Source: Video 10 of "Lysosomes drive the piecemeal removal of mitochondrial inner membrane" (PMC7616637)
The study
The authors use super-resolution and live-cell microscopy of cultured cells, mainly immortalized mouse embryonic fibroblasts, to study how mitochondrial membranes are remodelled, and test whether lysosomes and the ESCRT membrane-scission machinery have a part in it.

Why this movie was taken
It is one of two live recordings following the ESCRT protein Tsg101 alongside mitochondria and lysosomes. Cells express Tsg101-GFP (green). Mitochondria are labelled with MitoTracker CMXRos (magenta), which marks the inner membrane, and lysosomes with fluorescent dextran loaded overnight and chased (blue). No stress treatment is stated. There are three panels of the same field, unlabelled; judging from the colours, left is the merge, middle is MitoTracker alone in a heat-map scale (brighter colours mean stronger signal), and right is Tsg101-GFP alone. Airyscan confocal, one image every 5 s, 7 frames. No clock or scale bar is printed. The cell type is not stated for this movie; fibroblasts are likely.

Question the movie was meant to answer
How do the mitochondrial, lysosomal and Tsg101 signals change over time, and where is Tsg101 relative to the other two?

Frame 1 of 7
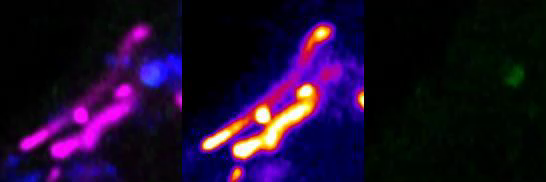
Two neighbouring mitochondria lie beside a small group of lysosomes, and the question is whether the cell's ESCRT machinery works where these organelles meet. Mitochondria constantly fuse, divide and shed damaged pieces, while lysosomes digest what they receive. Tsg101 belongs to ESCRT-I, which in other work helps recruit ESCRT-III to bud and cut membranes away from the cytosol, as when endosomes form internal vesicles. The movie can test whether Tsg101 gathers on a lysosome before or while it takes up mitochondrial membrane.

MitoTracker, loaded according to inner-membrane potential, is uneven at the start. One mitochondrion is thin, with a dim middle and stronger ends; a compact bead sits against it, and two small lysosomes flank its dim stretch. Its neighbour is thicker and strongly labelled, ending in a rounded knob on a somewhat dimmer neck, which faces the largest dextran-filled lysosome across a narrow gap. The dim stretch may hold less inner membrane or dye, or lie slightly out of focus.

Tsg101 already forms one weak patch, overlapping most of that lysosome rather than either mitochondrion. This could be ordinary endolysosomal ESCRT. Faint MitoTracker signal also coincides with the lysosome, perhaps mitochondrial material taken up earlier. Neighbouring lysosomes with strong dextran show neither signal, so dextran bleed-through is the less likely source, although this lysosome is close to saturation. No transfer can be inferred from this single time point.

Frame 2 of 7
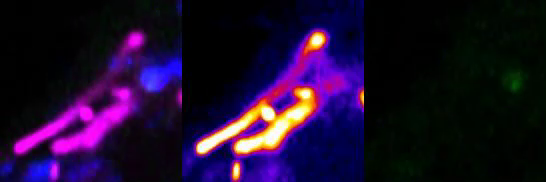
The thin mitochondrion slides lengthwise within 5 s, while Tsg101 stays on the lysosome. Both of its ends advance the same way, by about half a mitochondrial width, and its tip-to-tip length does not change, so the organelle is carried or pulled as a unit, perhaps along a microtubule. Its strongly labelled lower segment now reaches almost to the compact bead, further along the tubule than sliding alone would bring it, and the far end has drawn into a rounder knob. Stained inner membrane may have spread inside the tubule, or the tubule may have tilted into focus. New dye uptake through a rise in membrane potential is less likely to change just this segment so quickly. The stretch nearer the lysosomes remains dim, still flanked by the two small ones.

The bead keeps its strong label but is not carried along; it shifts the opposite way, so firm attachment to the sliding tubule looks unlikely. The neighbour's knob has become smaller and hooked, its neck unchanged, still without clear contact with the large lysosome. A short mitochondrial rod has come into view near that mitochondrion's other end.

The Tsg101 patch is no stronger and still overlaps the large lysosome, so there is no sign yet of ESCRT recruitment to a mitochondrion.

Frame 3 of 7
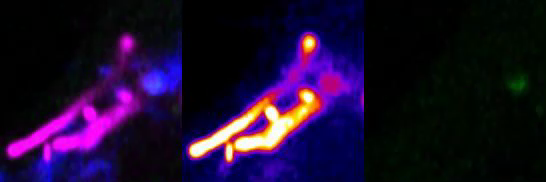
The thin mitochondrion keeps sliding and bends where its inner-membrane label is weakest. Both ends have advanced again with its length preserved, and the faint stretch now runs through a kink, while the lower segment is strongly labelled. A faint bridge still joins the two parts, so this is a thinned or dye-poor neck, not a completed division. Small lysosomes still lie on either side of the kink. In HeLa cells lysosomes were present at more than half of mitochondrial divisions (PMC8429648), so this could be a forming division site, but proximity may be chance, and no Tsg101 gathers there.

The short mitochondrial rod has jumped about one and a half mitochondrial widths, into the space between the thin mitochondrion and the thicker one's near end, and now touches or nearly touches both. Such a meeting can precede fusion, which is not shown. The bead has lengthened and abuts the thicker mitochondrion, where fusion likewise cannot be told from touching.

The large lysosome carries a more distinct MitoTracker spot, with the Tsg101 patch slightly clearer and still overlapping it. That fits mitochondrial material inside or against an ESCRT-bearing lysosome. However, the neighbouring mitochondria also look brighter, so better focus may explain part of the gain, and no mitochondrial piece was seen to enter. The thicker mitochondrion's knob still stops short of the lysosome.

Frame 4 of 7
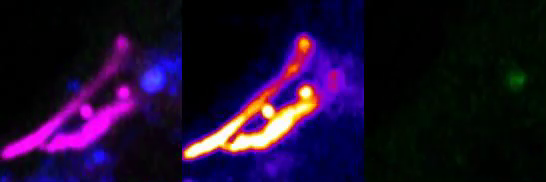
The thin mitochondrion keeps its continuity: its kink has straightened and MitoTracker now runs unbroken from the strongly labelled end to the far knob. The dim neck was therefore not a site of completed division. The small lysosomes have left the neck as its label recovers, with one now beside the tubule further along. Inner membrane or dye may have spread into the neck as the tubule pulled straight, though a return to focus would look similar. The tubule has meanwhile slid on lengthwise at unchanged length.

The thicker mitochondrion keeps its rounded knob facing the large lysosome, on a neck no dimmer than at the start. It could be a bud or only a bent tip, but it is not visibly being pinched off. At the other end, this mitochondrion now meets the thin one where the short rod lay, and the rod is no longer separate. The rod may have merged with one or both, or moved out of focus; fusion is not shown. The bead has rounded up again, so its earlier lengthening led to no evident merger.

Tsg101 remains on the large lysosome, slightly stronger than before. The MitoTracker spot there keeps about the same peak but covers less of the lysosome, so it gives no support for growing uptake.

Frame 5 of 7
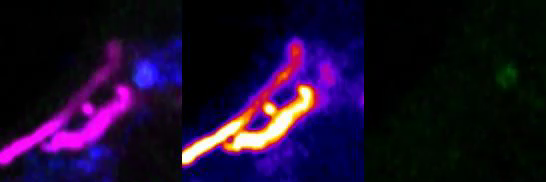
The thicker mitochondrion loses its neck: the dimmer link has filled in, and the tip is now a smooth, strongly labelled hook continuous with the body. This was more likely a bent or briefly constricted tip than a piece about to be cut off.

The large lysosome has begun to move, covering more than a third of its own diameter toward the two mitochondrial ends. The gap to the hook has narrowed but not closed, and the hook itself has moved little. The thin mitochondrion's far end moves on a different course, continuing its lengthwise slide as the leading end passes out of view, and the bead hardly moves. These separate paths speak against one shared flow or a tether and suggest that the lysosome and the thin mitochondrion are transported independently.

Tsg101 moves with the lysosome, which strengthens the case that it sits on or in that organelle, but its patch is weaker and more spread out. The MitoTracker spot moves too and dims along with it, so the lysosome may have shifted slightly out of focus; there is no sign of recruitment.

The thin mitochondrion's far knob has dimmed into an even, weakly labelled end, through spreading inner membrane or loss of focus. No released fragment is visible.

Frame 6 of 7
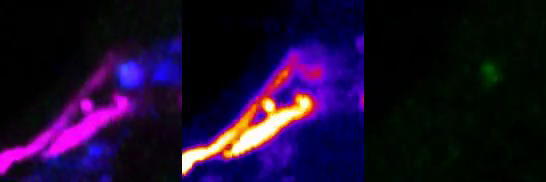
The Tsg101-bearing lysosome has moved up to the far end of the thin mitochondrion, not to the thicker one's hook. It covered about three-quarters of its own diameter in 5 s, roughly twice its previous step and perhaps motor-driven, and Tsg101 travels with it, further evidence that the protein sits on this organelle. The focus is tighter and lies slightly toward the mitochondrion, but any delay between channels could shift it on a moving lysosome.

The MitoTracker spot has moved too, now stronger and drawn out, with faint signal reaching the mitochondrial end. A neighbouring lysosome with strong dextran again has no such spot, so mitochondrial material in or on the moving lysosome remains a better explanation than bleed-through. Meanwhile the thin mitochondrion's end has dimmed and drawn back. Transfer of inner membrane could link these changes, but the end has been drawing back since the start through the tubule's lengthwise slide, and tilt would dim it beside a lysosome already carrying material. No piece is seen crossing.

The thicker mitochondrion has straightened and swung against the bead, its hook still attached.

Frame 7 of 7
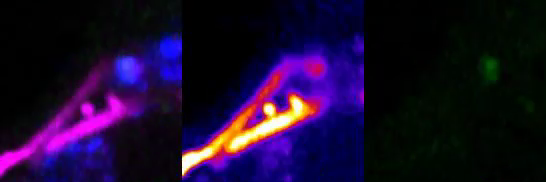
The lysosome keeps both its Tsg101 and its MitoTracker-positive material as it settles beside the thin mitochondrion, having moved about a quarter as far as in the previous interval. The drawn-out MitoTracker signal has rounded into a compact spot on the side of the lysosome away from the thin mitochondrion, with only a faint arc toward that mitochondrion's dim end. This fits inner-membrane-containing material held in or on the lysosome, perhaps after a connection thinned, but a turn of the lysosome would look similar, and the spot predates this approach.

Tsg101 is not clearly brighter and lies to the mitochondrial side of the spot. The two remain apart although the lysosome has nearly stopped, so they probably occupy different parts of it and the offset is not just a delay between channels. Earlier they largely overlapped. The movie shows a persistent lysosomal association, not new recruitment or scission.

The thicker mitochondrion has slimmed, and its end now forks into an upright hook and a fainter spur. The tip of the spur overlaps a faint dextran signal, so it may lie against, or partly be, a small lysosome carrying MitoTracker; no Tsg101 marks it and no release is visible. The bead appears joined to the thicker mitochondrion by a short stalk, though close contact could look the same. Across the whole 30 s, uptake remains plausible but unseen.

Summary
Mitochondria move and reshape their membranes continually, and lysosomes moving among them can receive material from them. In other work, ESCRT proteins such as Tsg101 help bud and cut membranes. At 0 s, Tsg101 already marks one dextran-filled lysosome that carries faint MitoTracker signal. From 0 to 15 s the thin mitochondrion slides lengthwise at constant length, about half a mitochondrial width every 5 s. Its dim stretch, flanked by small lysosomes, kinks at 10 s and straightens by 15 s, regaining label without division. A short rod moves between the two mitochondria at 10 s and is no longer separate at 15 s, when they meet there. The thicker mitochondrion's knob and neck, present from the start, become a continuous hook at 20 s; its end forks by 30 s without visible release. The Tsg101-positive lysosome starts to move at 20 s and by 25 s lies beside the thin mitochondrion's far end, its MitoTracker material drawn out toward that end. At 30 s this material is compact again. The slide weakens the idea that the far end shortened by giving membrane to the lysosome.

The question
The movie answers partly. It clearly places Tsg101 on one lysosome: the patch overlaps dextran in every frame and travels with the lysosome in frames 5 and 6, without consistent brightening. No distinct focus appears at the kink, the knob or the meeting point of the mitochondria. MitoTracker shifts within and between mitochondria, while a weak, fluctuating MitoTracker spot stays with the Tsg101-bearing lysosome. Frames 6 and 7 bring all three signals close to a mitochondrial end, and MitoTracker and Tsg101 then occupy different parts of the lysosome, the best support for mitochondrial material in or on it. Entry, Tsg101 recruitment and scission are not seen, and one field over 30 s cannot show that Tsg101 is needed.

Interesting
First, only one of several lysosomes here has clear Tsg101, and it also carries MitoTracker; others with strong dextran have neither, which makes bleed-through less likely. It may be processing mitochondrial membrane, be under repair, since ESCRT-I also assembles on damaged lysosomes (PMC13442042), or be autofluorescent. The steady patch differs from the paper's Supplementary Video 9, laid out the same way, where compact foci appear and vanish abruptly. Confidence in the pairing is moderate, in its meaning low. Counting many lysosomes, with dextran-only and MitoTracker-only controls, a damage marker and an inner-membrane protein tag, would test it.

Second, the thin mitochondrion slides lengthwise while the bead first shifts the other way, arguing against field drift. Microtubule motors could pull it, and its strongly labelled end leads. I am confident of the movement, not its cause. Imaging microtubules and briefly depolymerizing them would test this.

Third, the bead remains strongly labelled and close to both mitochondria, possibly gaining a stalk to the thicker one at 30 s. It could be a small mitochondrion, a tethered bud or a fragment between fusion attempts. Confidence is low. Photoactivated matrix GFP would reveal continuity, and volume imaging with an outer-membrane marker would reveal a stalk.

